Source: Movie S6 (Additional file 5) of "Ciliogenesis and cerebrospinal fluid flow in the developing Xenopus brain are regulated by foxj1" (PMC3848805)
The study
The authors map ciliated cells in the developing brain of the frog Xenopus laevis, track fluorescent beads to study movement of cerebrospinal fluid in the ventricles, and test the role of the gene foxj1.

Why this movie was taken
To look at the ventral and lateral surfaces of the fourth (hindbrain) ventricle without the influence of the multiciliated cells of its dorsal roof. The brain was explanted, opened along the dorsal midline, the roof removed, and the tissue mounted flat in fluid containing fluorescent beads (1.0 µm beads are described for the study). No knock-down is mentioned; the exact stage is not stated. Single greyscale panel: first a brightfield image of the region, then fluorescent beads (bright spots), finally a z-projection of all recorded frames, in which moving beads would leave tracks. Anterior (a) is left, posterior (p) right. The ventral midline runs through the middle region of the image; rhombomere regions lie lateral to it. White lines mark rhombomere boundaries. Plays in real time; no clock or scale bar.

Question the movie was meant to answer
Do beads move over these surfaces, and if so, in what direction and does the movement differ between places?

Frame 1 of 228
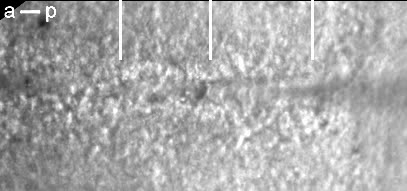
The hindbrain neuroepithelium lies opened like a book, exposing the surface that normally lines the fourth ventricle. Its ventral midline, the floor plate region, runs along the anterior–posterior axis as a furrow, clearest as a dark strip toward the posterior end. On either side lie the rhombomeres, the repeated segments of the hindbrain, with three of their boundaries marked. The cells' apical faces point into the ventricle, where their cilia can contact cerebrospinal fluid.

Motile cilia push fluid when they beat with an asymmetric stroke or tilted rotation, and their shared polarity sets the flow direction. In other vertebrate embryos, floor plate cells carry single motile cilia that depend on Foxj1. In the intact ventricle, the multiciliated cells of the roof could drive or mask flow near the floor. Removing them asks whether ventral and lateral cells can move fluid themselves, and whether midline and rhombomeres differ. Opening the ventricle also removes its normal confinement, so any flow will show local driving ability rather than the full in vivo circulation.

For now this brightfield view shows only anatomy: a continuous, granular tissue surface around the midline. Individual cilia are not resolved and no fluorescent beads are shown, so neither beating nor flow can be judged yet.

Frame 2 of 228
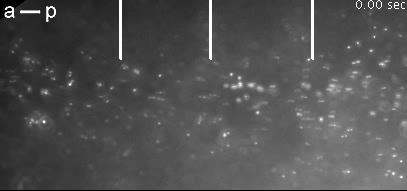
Fluid close to the exposed ventricular surface is probably already moving along the body axis, since the first bead image, at clock zero, shows motion within a single exposure. Many beads over and beside the ventral midline are drawn into short streaks or paired spots lined up anterior–posterior, whereas several lateral beads over the most posterior rhombomere region are nearly round, so they are slower or stuck to the tissue. Brownian motion would move a 1 µm bead only slightly in a brief exposure and in no preferred direction, and drift of the whole explant would smear every bead alike.

With the roof removed, its multiciliated cells cannot be the driver. Motile cilia on floor plate cells are the likely source, although residual currents from mounting remain possible until the motion proves to persist. A streak gives an axis but not a sense, so whether fluid runs anteriorly or posteriorly needs the following frames. Beads are sparse over the lateral rhombomeres, which limits comparison there.

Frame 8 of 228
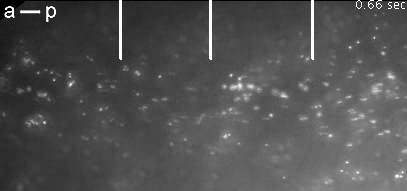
Fluid over the ventral midline is flowing posteriorly, which settles the direction left open earlier. A compact group of beads just behind the most posterior marked boundary moves steadily toward the tail end for the whole 0.66 s, and its neighbours travel with it. Most lateral beads here move tailward too, at roughly 70–90% of midline speed, while others cover only about a fifth of that distance or barely move. In the rhombomere between the first two marked boundaries, a few faint beads also run tailward, at least as fast as those behind the last one. Groups that stay in place, including much of the bright row along the middle, are probably stuck to the tissue, so the explant is not drifting. That row also shows that elongated or paired spots alone were weaker evidence for motion than I suggested.

This pattern fits motile cilia polarized to push fluid tailward, strongest near the midline, on floor plate cells and perhaps lateral cells too. Beads travelling higher above the surface could also differ in speed, and some defocus as they move. A residual current remains possible over such a short interval.

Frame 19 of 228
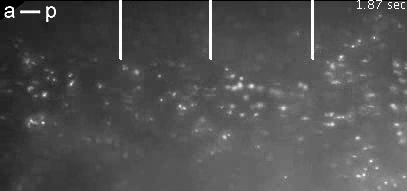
Cilia on the exposed ventral surface are probably driving a sustained posterior flow. Over another 1.2 s, beads near the midline behind the last marked boundary keep travelling tailward, slowing gently as they move away from it, and fresh beads arrive from the anterior side to replace those leaving. A bead just lateral to this stream moves at roughly half the speed. A row farther out stays fixed while neighbours pass, as does part of the row along the middle, so the tissue itself is not drifting.

This steadiness weakens the case for a leftover mounting current: at this scale viscosity damps fluid motion quickly unless something keeps pushing. A slow leak or convection in the chamber could still persist, but would not obviously favour the midline. Graded speeds suit a ventral strip of polarized cilia dragging adjacent fluid along, although bead height also affects speed.

Farther anterior, faint blurred beads run tailward past the stuck ones, the clearest at about one and a half times the speed behind the last boundary. Posterior flow therefore extends into the anterior rhombomeres, where fixed beads are a poor guide to the fluid above them.

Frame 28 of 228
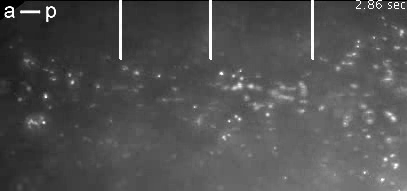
Fluid along the ventral surface keeps being driven posteriorly, and individual beads show shear within the flow. Behind the last marked boundary, a bead pair beside the midline travels tailward throughout this second, slowing only slightly. On the same side, one bead farther out moves at about half that speed, and a still more lateral one at about a quarter. Other beads at similar lateral distances keep pace with the pair, however, so lateral fluid is not uniformly slow. The pair also turns as its more medial bead catches up, as expected where fluid moves faster toward the midline.

This suits a ventral band of polarized motile cilia pulling viscous fluid alongside it, with or without help from lateral cilia. Height matters too: two beads that begin almost together separate, probably because they ride at different levels above the tissue.

Farther anterior, sharp beads near the midline stay stuck or creep, but faint ones stream past them tailward at about 1.3 times the speed behind the last boundary. The creeping beads therefore probably hug the surface, and do not show weaker driving there.

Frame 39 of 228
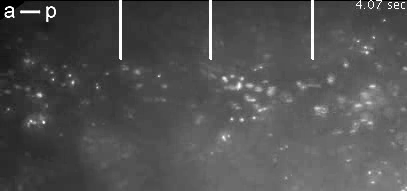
Fluid beside the ventral midline keeps streaming tailward across more than one rhombomere boundary. A bright streaky bead in the rhombomere between the first two marked boundaries runs past the middle one at roughly one and a half times the speed seen behind the last boundary. A bead group just anterior to the last boundary also crosses it, so neither boundary visibly interrupts midline flow. Behind the last boundary, a compact group catches and passes a pair that barely advances, although both lie at almost the same distance from the midline.

That overtaking tempers my lateral-shear argument: some of the speed differences I described could reflect bead height. Fluid probably moves fastest near beating cilia tips and slower against the cell surface or far above it, and the slow pair's blur suggests a different level from the sharpest beads, without saying whether above or below.

Sustained drive by polarized floor plate cilia still fits best, and it probably acts in anterior rhombomeres as well, where attached clusters stay in place as blurred beads sweep by.

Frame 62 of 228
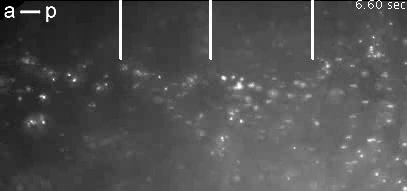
Fluid keeps moving tailward for another 2.5 s, and the bead supply is renewed from the anterior side, as expected if floor plate cilia beat continuously. Behind the last marked boundary, a bright bead just beside the midline runs posteriorly; beads followed here slow gradually toward the tail end. In the rhombomere anterior to that boundary, one bead leaves a row of three and drifts tailward at only about a quarter to a third of that speed, while its two neighbours stay fixed. Those two are therefore probably adhering to the apical surface or its cilia, and being stationary says nothing about the fluid above them.

Farther lateral over the most posterior rhombomere, more beads have arrived, and a loose group there advances tailward at well over half the midline bead's speed. Viscous drag may spread the stream widely, or lateral cells may contribute. Bead height remains an alternative for both contrasts.

Faint beads over the anterior rhombomeres also travel tailward: near the midline one passes the first marked boundary and others the middle one, faster than the beads behind the last boundary. Flow is thus continuous along the segments.

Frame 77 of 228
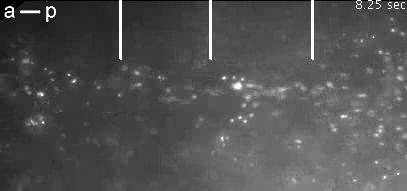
Behind the last marked boundary, the ventral surface keeps pushing fluid tailward, and speed over the tissue is set by both distance from the midline and probably height. A bead near the midline advances steadily, one in the lateral stream runs at roughly three-quarters of that speed, and beads farther out at about a third to a half. This gradient fits a ventral band of ciliary drive whose pull spreads sideways through viscous fluid.

At about the same lateral distance as the intermediate stream, however, one bead creeps tailward and slows further while faster beads pass it. It may be near the cell surface, where friction holds fluid back, or transiently touching it; either supports the height effect suspected earlier.

In the rhombomere anterior to that boundary, elongated beads line up in a narrow file behind a fixed midline cluster and move tailward about 10–20% faster than beads behind the boundary. Streaks one rhombomere farther anterior travel the same way, at least as fast. The midline stream therefore already runs fast before reaching the most posterior region, although bead height could contribute to the contrast.

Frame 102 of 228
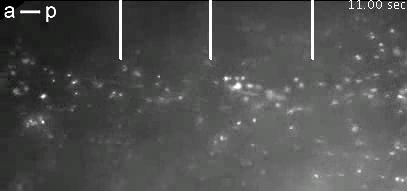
Behind the last marked boundary, the ventral surface keeps driving fluid tailward at 11 s with no sign of fading, which again favours continuously beating cilia over a decaying mounting current. A loose bead group near the midline crosses this region, and lateral beads still reach roughly three-quarters or more of its speed. Viscous coupling may spread the midline drive this widely, or lateral cells may add their own.

The creeping bead noted earlier now covers only about a tenth of the midline group's speed while faster beads pass on both sides. Distance from the midline alone therefore cannot explain its lag. It keeps inching posteriorly and blurs as it leaves focus, so it is probably in a slower fluid layer or intermittently touching the tissue.

In the rhombomere between the first two marked boundaries, the midline stream runs tailward faster than behind the last one, yet beneath or beside it two sharper beads creep anteriorly for more than a second, at about a tenth of the stream's speed. Fluid close to the surface may recirculate locally there, or moving cilia may be shifting beads they hold. This is the clearest anterior movement so far, and it is small.

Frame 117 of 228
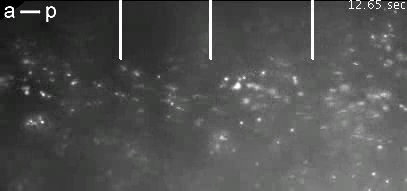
Between 11.0 and 12.65 s, the ventral surface keeps driving fluid tailward without faltering. A streaky bead pair near the midline is already moving fast in the rhombomere anterior to the last marked boundary, then crosses it; beads there run slightly faster than those behind it. One rhombomere farther anterior, faint beads beside the midline travel tailward too, some at comparable speed. The slow beads in these regions, including two lateral ones that barely creep, are probably held by the surface or in slow fluid close to it.

Behind the boundary, one lateral bead runs at roughly 80% of midline speed, whereas another, on the opposite side of the midline, reaches only about 40–45%. Viscous spread from ciliated floor plate cells could explain both, with bead height or unequal lateral drive adding the difference.

The creeping bead has almost stopped while faster beads pass it, so transient adhesion or contact with the tissue now seems more likely than free travel in a slow layer.

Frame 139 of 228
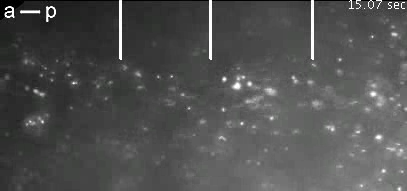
The ventral surface is still driving posterior flow at 15 s, undiminished. Between about 13.5 and 14.5 s, a bead beside the midline sweeps across the middle marked boundary about one and a half times as fast as beads behind the last one. A bright bead then enters from the rhombomere anterior to the last boundary and travels tailward at nearly constant speed between 14.3 and 15.07 s, at the head of a small group. On one side, a lateral bead keeps roughly 70% of its speed while another, nearer the midline, manages only about 40–50%. Lateral distance alone therefore cannot set speed. Height above the beating cilia is the likeliest second factor, though patchy drive is possible.

Several lateral beads drift slightly outward as they go tailward. In intact Xenopus larvae, beads in the ventral fourth ventricle also tend toward the sides while moving posteriorly (PMC3350447), so opening the ventricle need not be the cause.

Two lateral beads, one on each side of the last boundary, creep at under a tenth of midline speed as others pass. The midline cluster anterior to that boundary and the most anterior cluster stay fixed, probably by adhesion.

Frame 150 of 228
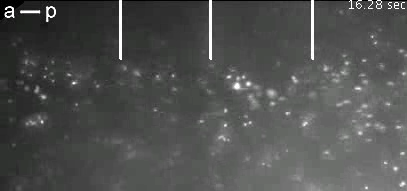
The ventral surface is now carrying a dense cohort of beads past the last marked rhombomere boundary. Beads that were faint streaks in the rhombomere just anterior come into focus behind the boundary and move tailward together, so fluid is already moving posteriorly before it reaches the most posterior region.

Because many of these beads travel at once, they sample the speed profile better than earlier single beads. From 15.73 to 16.28 s, a pair crossing the boundary near the midline is fastest, and midline beads farther posterior move at about 85% of its speed. Speed therefore falls along the axis, perhaps because the stream spreads as it runs tailward. At comparable positions behind the boundary, lateral beads reach between about half and nine-tenths of midline speed. Two beads at almost the same lateral distance differ nearly twofold, so height or local drive still matters. The broad falloff supports drive from polarized floor plate cilia, spread sideways by viscosity.

In the rhombomere anterior to that boundary, the midline cluster hardly moves and one lateral bead only creeps, probably because both are held near the tissue.

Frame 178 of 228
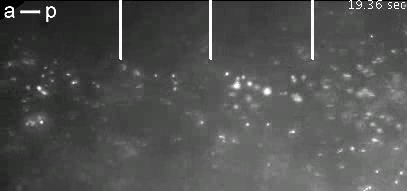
Floor plate cilia are probably still delivering steady posterior drive near 19 s, moving successive groups of beads tailward. Between 17.8 and 18.8 s, a bright bead near the midline crosses the last marked boundary at almost constant speed, and a blurred cluster follows at nearly the same pace. Motile cilia elsewhere commonly beat at ten or more strokes per second; ventral cilia of the zebrafish central canal average about 38 (PMC6989091). With images about 0.11 s apart, individual strokes would be averaged out, so smooth transport does not show that the cilia beat in synchrony.

Lateral beads behind the boundary also advance, some at perhaps two-thirds of midline speed, although crowding makes tracks less certain.

In the rhombomere just anterior, a lateral bead creeps at under a twentieth of midline speed, while the bright midline cluster stays fixed. Both are probably held by the surface. One rhombomere farther anterior, streaking beads run tailward along the midline at least as fast as those behind the last boundary, passing sharp beads that remain stuck.

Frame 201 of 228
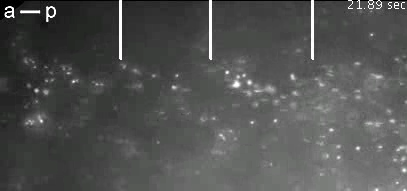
The exposed ventral surface is still transporting fluid tailward at nearly 22 s. Between 19.36 and 20.24 s, a blurred bead cluster near the midline crosses the last marked boundary, while a brighter bead well to one side covers a similar distance. That equal pace shows that the lateral falloff is a trend, not a rule. Fluid driven by floor plate cilia may spread sideways through viscous coupling, or lateral cells may add drive. The two also differ in focus, so height could mask a real gradient.

By contrast, two sharp lateral beads just anterior to the boundary, and another farther out behind it, inch tailward at only about a twentieth of that pace or less. Their slow advance probably reflects drag at the apical surface or weak, repeated adhesion.

Farther anterior, streaking beads cross the middle marked boundary tailward at roughly 1.3 times the speed just behind the last one, and a crowd of faint beads follows in the next rhombomere. Driven fluid thus extends well forward, while attached clusters mostly hold their places.

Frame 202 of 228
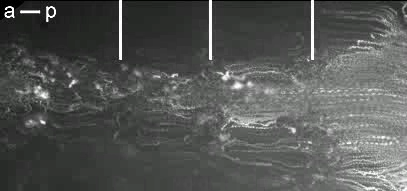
The ventral surface moved fluid along the body axis throughout the recording, and its spatial pattern now emerges because this z-projection overlays all bead positions. Behind the last marked boundary, long, nearly parallel tracks cover both midline and lateral tissue, some bending outward as they run posteriorly. Near the midline, evenly spaced dots mark successive positions of steadily moving beads, as continuously beating, polarized floor plate cilia would produce. Lateral tracks include close-spaced dots and continuous lines, left by slower beads. The projection itself shows no direction; that comes from the earlier frames.

Anteriorly, axial tracks are fainter and mixed with wavy ones around attached clusters. Faintness here does not mean slow flow: beads there are few, blurred and fast, so each leaves little light in any one place, and the earlier frames showed them running tailward at least as fast as beads behind the last boundary.

Lateral tracks thin out near the middle and last boundaries, while midline tracks reach across the last one. Some lateral beads did cross the last boundary earlier, so this thinning is not a complete break. Tissue relief shifting beads out of focus, coarse rendering of this image, or weaker local drive could explain it.

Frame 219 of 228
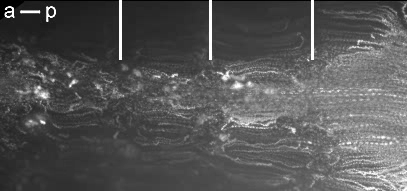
The ventral surface did nothing new here: this is the same overlaid recording, now rendered more cleanly, and the added tracks were hidden by compression at frame 202. They show that fluid is transported along the body axis in every visible rhombomere, including beside the attached clusters anteriorly, where long, finely dotted or curved tracks now stand out. That agrees with the fast tailward beads seen there during the recording.

Lateral tracks follow the segmentation. On one side they bow gently within each rhombomere and crowd or tangle near the boundaries, yet a few run obliquely past the middle one, so the lateral break is incomplete. On the other side, one track hooks sideways just before the last boundary. Boundary relief may steer or locally recirculate fluid, or lateral cilia may push along a different axis; the projection cannot separate these. Behind that boundary, parallel midline tracks still fit polarized floor plate cilia, and the outward bend of lateral tracks shows the stream widening as it runs tailward.

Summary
With the multiciliated roof removed, the opened hindbrain neuroepithelium still transports fluid tailward along its ventral and lateral surfaces, in every visible rhombomere. Beads were already moving posteriorly by 0.66 s and were still doing so near 22 s, at undiminished speed. Viscosity would quickly stop unpowered flow, so something keeps pushing. Polarized motile cilia on floor plate cells are the likeliest source, perhaps with help from lateral cells: single-ciliated cells line both the floor and the lateral walls of this ventricle in Xenopus tropicalis (PMC7731788). Neither cilia nor beating was visible here.

Midline beads were fastest in the middle rhombomeres and slowed tailward. Between the first two marked boundaries they commonly moved about 1.2–1.5 times as fast as just behind the last one, and beads followed across the last boundary lost roughly a fifth of their speed. Behind it, lateral beads typically moved at about 60–90% of midline speed, falling with distance. Others stayed fixed or crept, probably held by or close to the apical surface. The final projection (frames 202–219) shows straight tracks near the midline and more curved or tangled ones laterally near boundaries.

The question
The movie answers most of it. Beads clearly move over these surfaces without the roof, and all fast movement is posterior, in the anterior rhombomeres as well as behind the last boundary. In the intact ventricle of a companion movie (Movie S5), beads in the ventral planes also run posteriorly, so the explant keeps the direction seen there. Midline flow crosses the middle boundary (frames 39, 62, 139, 201) and the last one (frames 39, 117, 139, 178, 201).

Movement differs between places: it is fastest along the midline, faster in the middle rhombomeres than behind the last boundary, and slower and more curved laterally. The exact ratios are less certain, because bead height, focus and sticking vary and anterior fast beads are few and blurred. Loss of Foxj1 strongly slows flow at the roof in another companion movie (Movie S7), but no cilia-disabled floor is shown, so this movie does not prove the source.

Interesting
Lateral flow appears organised by rhombomere. Tracks bow between boundaries and tangle near them, and one hooks sideways before the last boundary. Boundary ridges might steer fluid, or boundary cells might differ in cilia. I am moderately sure of the pattern, unsure of the cause. Depth-resolved bead tracking with cilia and polarity staining would test it.

Some beads stay fixed or creep while neighbours pass, and two in the rhombomere between the first two boundaries crept anteriorly under or beside a fast tailward stream (frames 76–92). Local recirculation near the surface, or cilia shifting beads they hold, might explain that. I am confident of the movement, but not of its cause or that the surface is regionally sticky. Beads with different coatings, tracked in several explants, would help.

Behind the last boundary the stream slows and some lateral tracks bend outward. A widening stream would do both. Outward and posterior flow is also reported for the ventral fourth ventricle of intact larvae (PMC3350447), so opening the ventricle is not needed to explain the bend; lateral cilia may beat obliquely. High-speed imaging of lateral cilia would test this.

